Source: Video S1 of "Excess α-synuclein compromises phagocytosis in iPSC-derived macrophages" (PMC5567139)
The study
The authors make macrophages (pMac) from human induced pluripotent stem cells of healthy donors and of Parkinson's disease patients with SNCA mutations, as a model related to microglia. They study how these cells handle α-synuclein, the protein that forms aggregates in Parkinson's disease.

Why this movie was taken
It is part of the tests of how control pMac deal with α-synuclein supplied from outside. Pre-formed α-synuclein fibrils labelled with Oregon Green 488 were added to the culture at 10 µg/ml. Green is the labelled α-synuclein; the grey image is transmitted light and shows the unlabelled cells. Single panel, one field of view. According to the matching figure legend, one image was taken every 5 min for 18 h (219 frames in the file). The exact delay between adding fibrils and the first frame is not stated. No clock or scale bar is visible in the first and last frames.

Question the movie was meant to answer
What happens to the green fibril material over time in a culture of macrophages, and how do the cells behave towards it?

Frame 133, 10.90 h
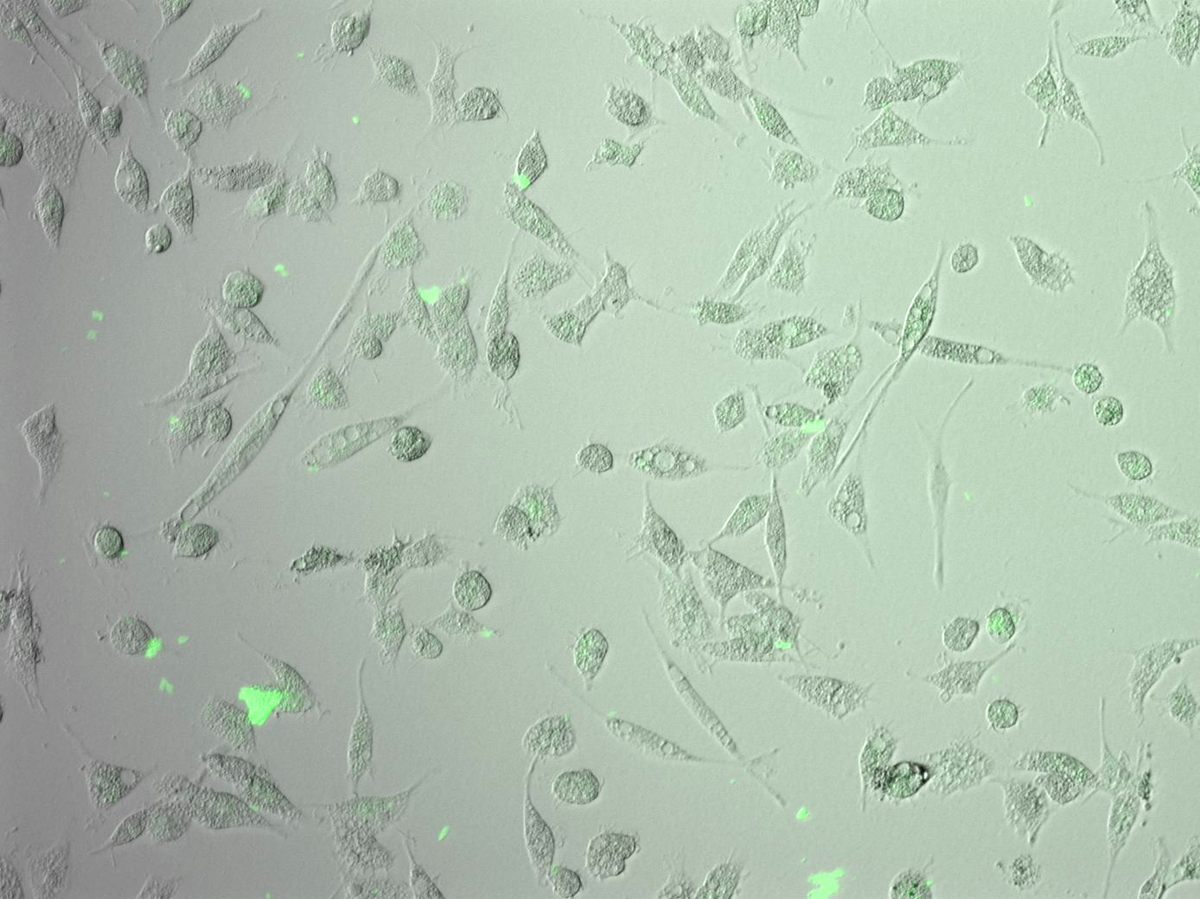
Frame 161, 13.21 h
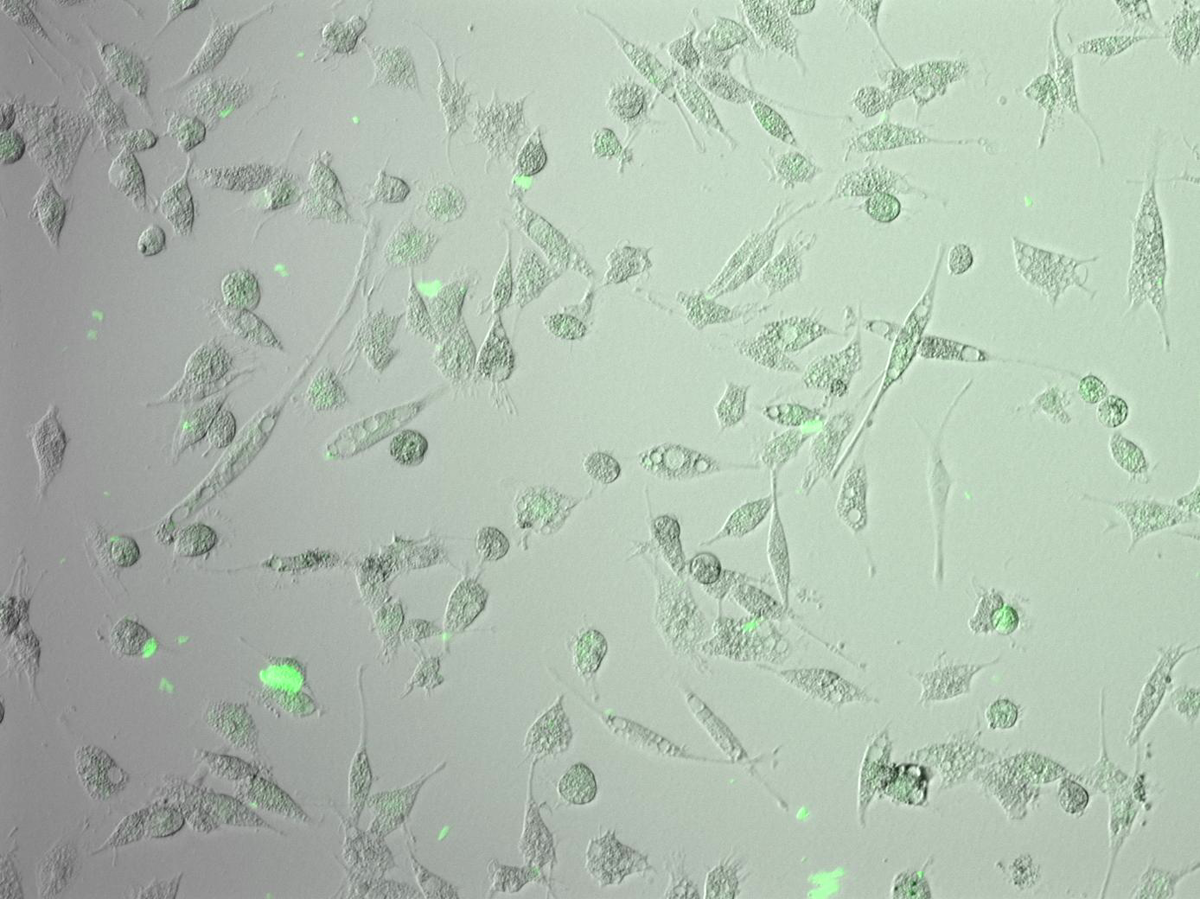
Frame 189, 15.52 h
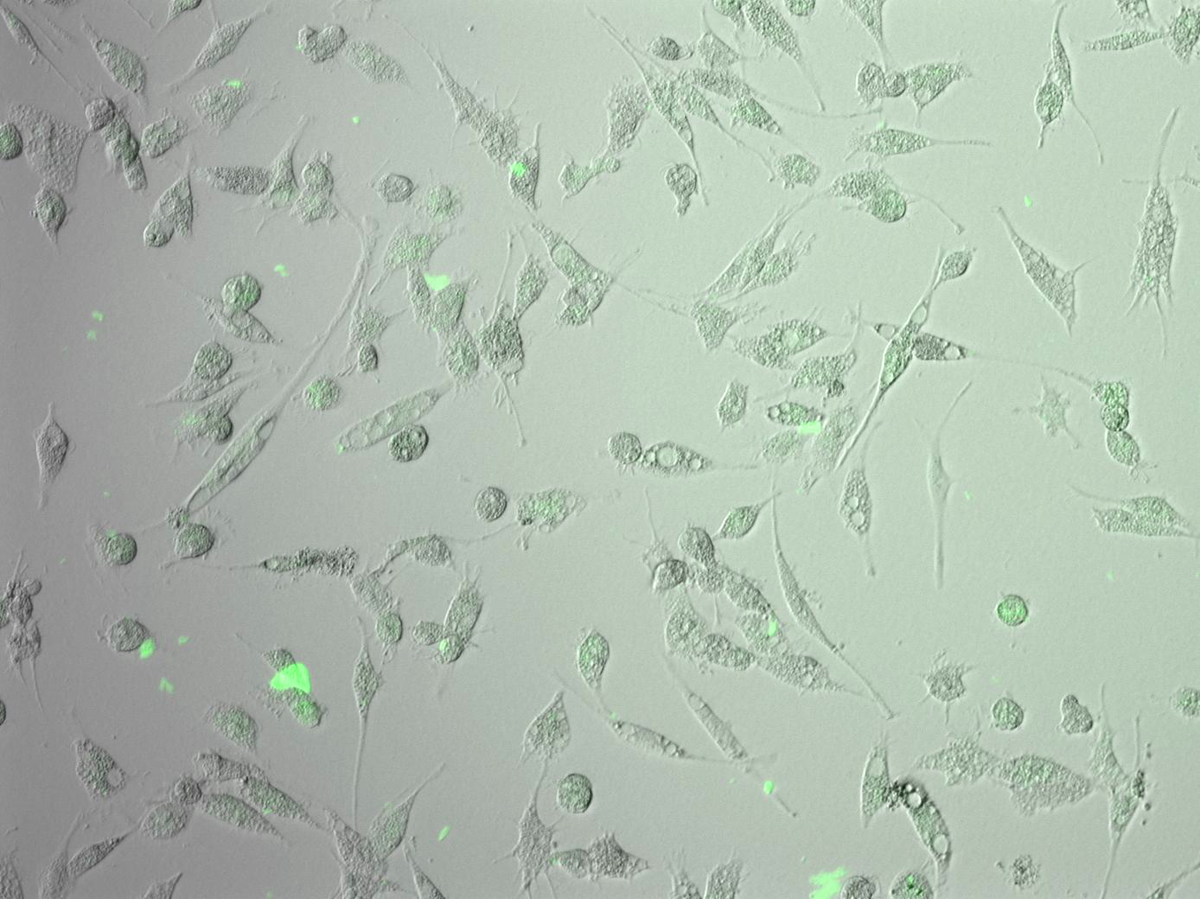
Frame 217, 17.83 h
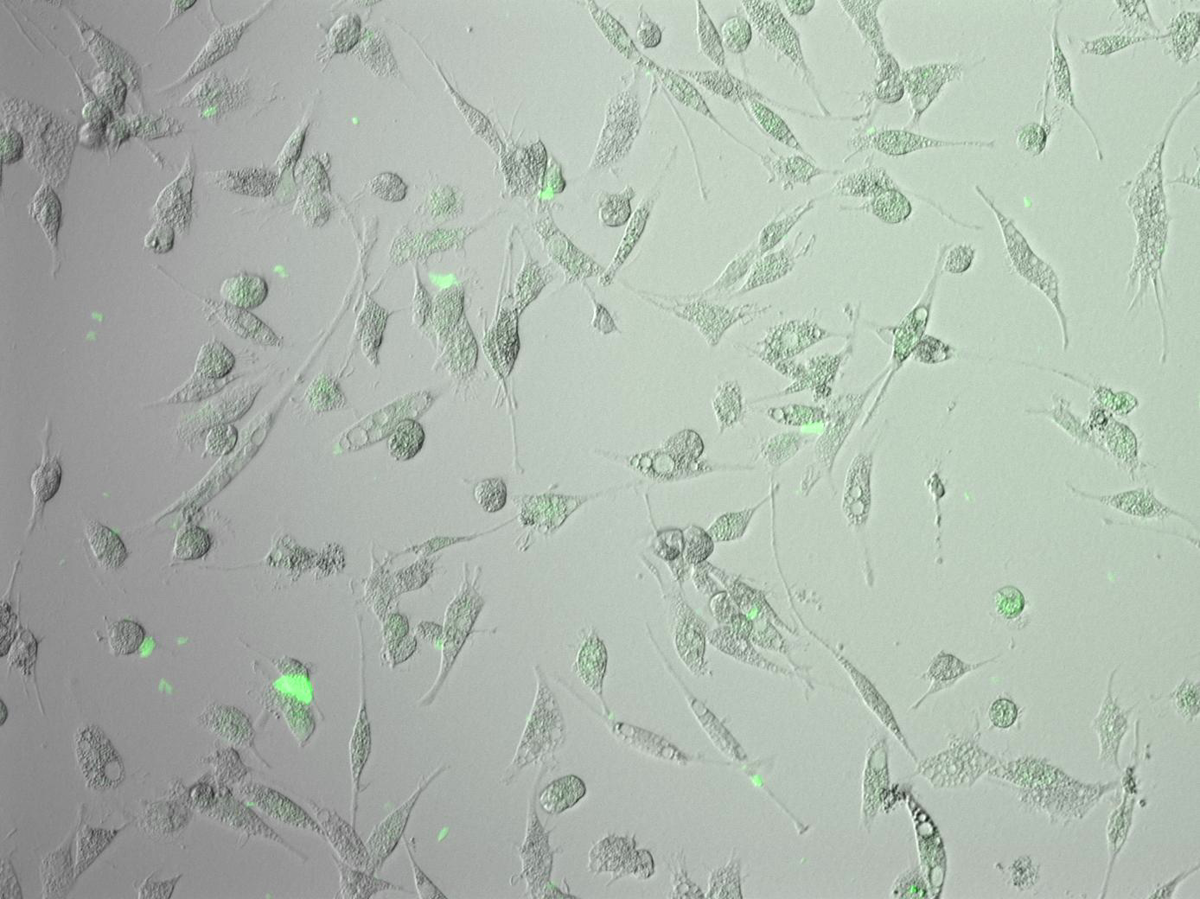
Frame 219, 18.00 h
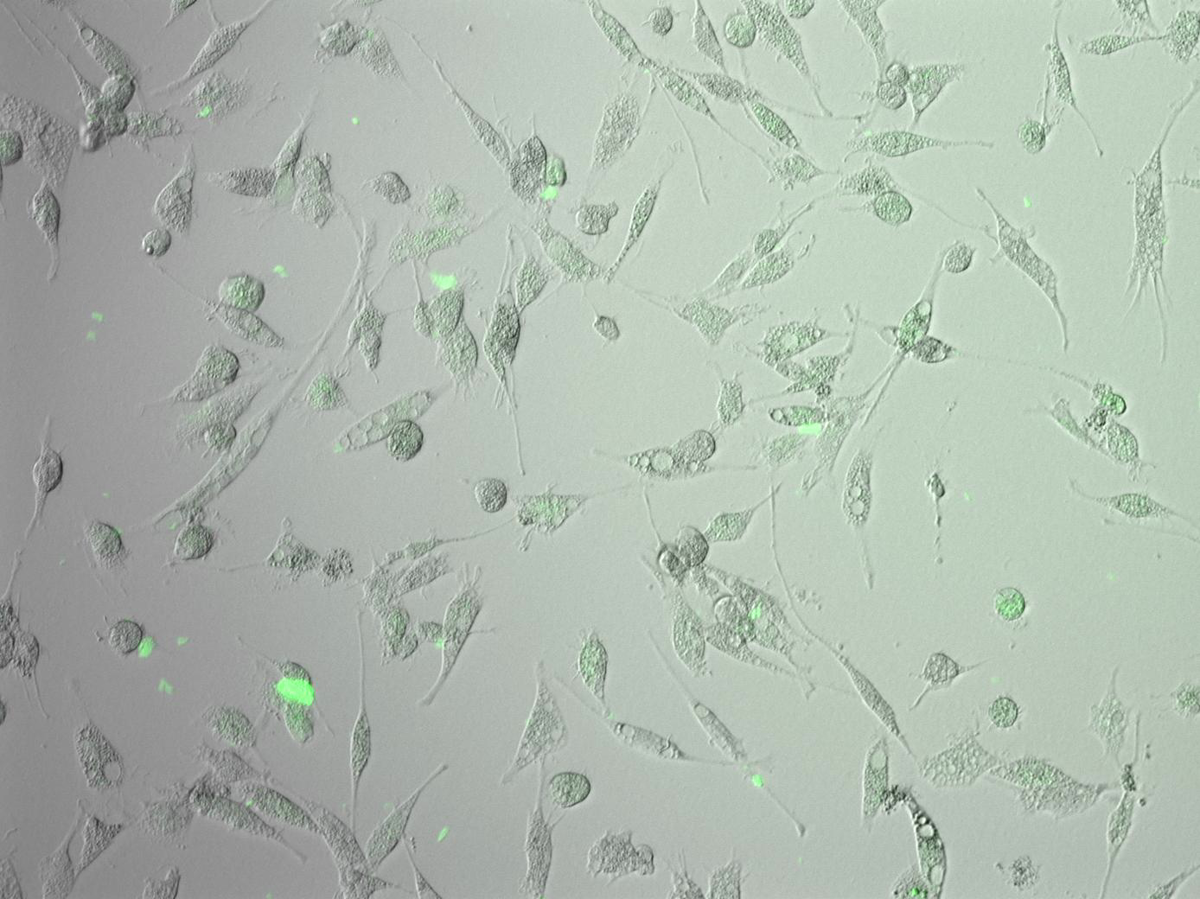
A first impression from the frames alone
A thin bridge joins two macrophage groups, with a moving swelling along it. Seen: no clear link is visible at 14.86 h. By 15.36 h a thin process spans the gap to the star-shaped cell, and it is still there at 18.00 h. From about 16.4 h an elongated, faintly signal-bearing swelling lies on this line; it is nearest the star-shaped cell at 16.93 to 17.42 h and appears to lie back toward the group by 18.00 h. Established: in other work, microglia exchange α-synuclein through actin-based connections. Inference: this could be a nanotube-like bridge with a cargo bulge, or simply a thin cell whose body slides along its own processes. The swelling is large, which favours a cell body, but the link reaches a cell with granular label, so transfer is worth testing.

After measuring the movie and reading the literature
The "bridge" is one slender macrophage crawling
What looks like a thin bridge with a moving swelling between two groups of macrophages is most likely one spindle-shaped cell whose body slides about 150 µm forward along its own long process, with no green fibril signal detected on it.

The first reader saw a bridge form between a group of macrophages and a star-shaped macrophage with dark debris, with a faintly labelled swelling moving along it and back, and asked whether it could be a nanotube carrying α-synuclein.

The tests that would settle this cannot be run: there is no nuclear, membrane or actin label and no depth. An automatic tracker also failed, with its own control. What remains is reading frame by frame, a kymograph and colour measurements, on one cell.

They point one way. A spindle-shaped cell is visible from about frame 100. By frames 160-186 its leading process runs past the edge of the group, where thumbnails hide it. The tip is free and remodels, forking or fanning at frames 190-198. The body pauses at frames 168-183, then slides forward: 101 px along the path at frame 186, 186 at 198, 239 at 210, 261 at 219. That is about 148 µm since frame 150, at about 0.73 µm/min in the main move (scale from Fig. 4A). It slows but does not return. One cruder readout suggested a late return, but it mixed in neighbouring objects. The swelling is 11-15 µm wide, as a cell body is. No nucleus is resolved.

The tip passes the star-shaped cell and meets a different, vacuolated cell at about frames 212-217, with a gap again at 219; spikes of the star-shaped cell touch or cross it in projection.

No label is detected moving. The body is brighter in green than both flanks in 0 of 30 frames; against the right flank alone it reads 0.9 ± 1.16 levels, against the left 0.0 ± 0.4, as the uneven green haze would give. The vacuolated cell reads 2.0 before and after contact, and the star-shaped cell does not gain. A bright clump on a neighbour's process is easily followed by the same colour measure. Traces below the compression limit stay possible. Drift and splicing are excluded.

The source paper shows this field in Fig. 4A, including the spindle cell, but arrows the neighbour's fibril uptake. I found no comment on this cell in the text or supplement; Fig. 5 shows other experiments.

The nearest opened paper describes the same movement in Schwann cells over more than 100 µm. pMac were reported to move little on average, but one selected cell does not contradict that. Nanotube transfer of α-synuclein between microglia is published; this is not shown to be a case of it. Interest is low.

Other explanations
Nanotube-like bridge with a cargo bulge, about 1%. For: thin line, moving swelling, published TNTs in microglia. Against: the swelling is a whole pre-existing cell and the tip is free through most of the window.
Transfer of label at the late contacts, about 2%. For: contact in projection with the vacuolated cell at 212-217 and with spikes of the star-shaped cell. Against: no green above both flanks (0 of 30 frames), no change in the vacuolated cell (2.0 and 2.0), no rise in the star-shaped cell. Contact lasts at most about half an hour on film, and traces below the compressed colour limit are not excluded.
Directed movement toward label-bearing cells: cannot tell; one cell, no control.
Drift or splice: excluded by; static debris makes vertical lines in the kymograph.

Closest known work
Nearest: PMC3522601 (opened, passages): bipolar Schwann cells send out a long process and the nucleus moves along it for more than 100 µm while the rear retracts. Same movement; different cell type.
PMC5470330 (opened, passages): pMac on plastic moved 53 ± 11 µm accumulated distance in 5 h and "hardly moved". Same kind of cell; the cell here moved about 110 µm in 2.7 h (160 px, frames 186-219), but it is one selected cell with fibrils present.
PMC12424127 (opened, passages): iPSC-microglia migrating to ADP, about 5 µm/min.
PMC8527836 (opened, passages): microglia and human monocyte-derived cells pass α-synuclein through F-actin-positive connections; here no transfer is seen and the link is a cell.
PMC10195781 (opened, passages): TNT criteria are at least 10 µm length, hovering, F-actin; mean diameters about 0.3-0.6 µm. Hovering and F-actin untestable here.
PMC5719970 (abstract only): TNT transfer in human astrocytes.
Left as new: only that one elongated cell in a pMac culture does this; no new principle.

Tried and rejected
Template tracking: failed, including its debris control; not used. 
Wide-centroid readout: suggested a late backward shift (244 to 228 px, frames 210-219); set aside because it includes the star-shaped cell and debris, and the body peak and crops go forward. 
Texture segmentation: merged with neighbours; discarded. 
Perpendicular widths: body consistent, process values noisy (0-19 px), so no process width is claimed. 
Green kymograph: dominated by compression blocks; replaced by flank differences. Control for that colour measure: it follows a fibril clump on the neighbour's process from about (802,813) at frame 174 to (755,777) at 206, so bright cargo would be seen; weak label would not necessarily.

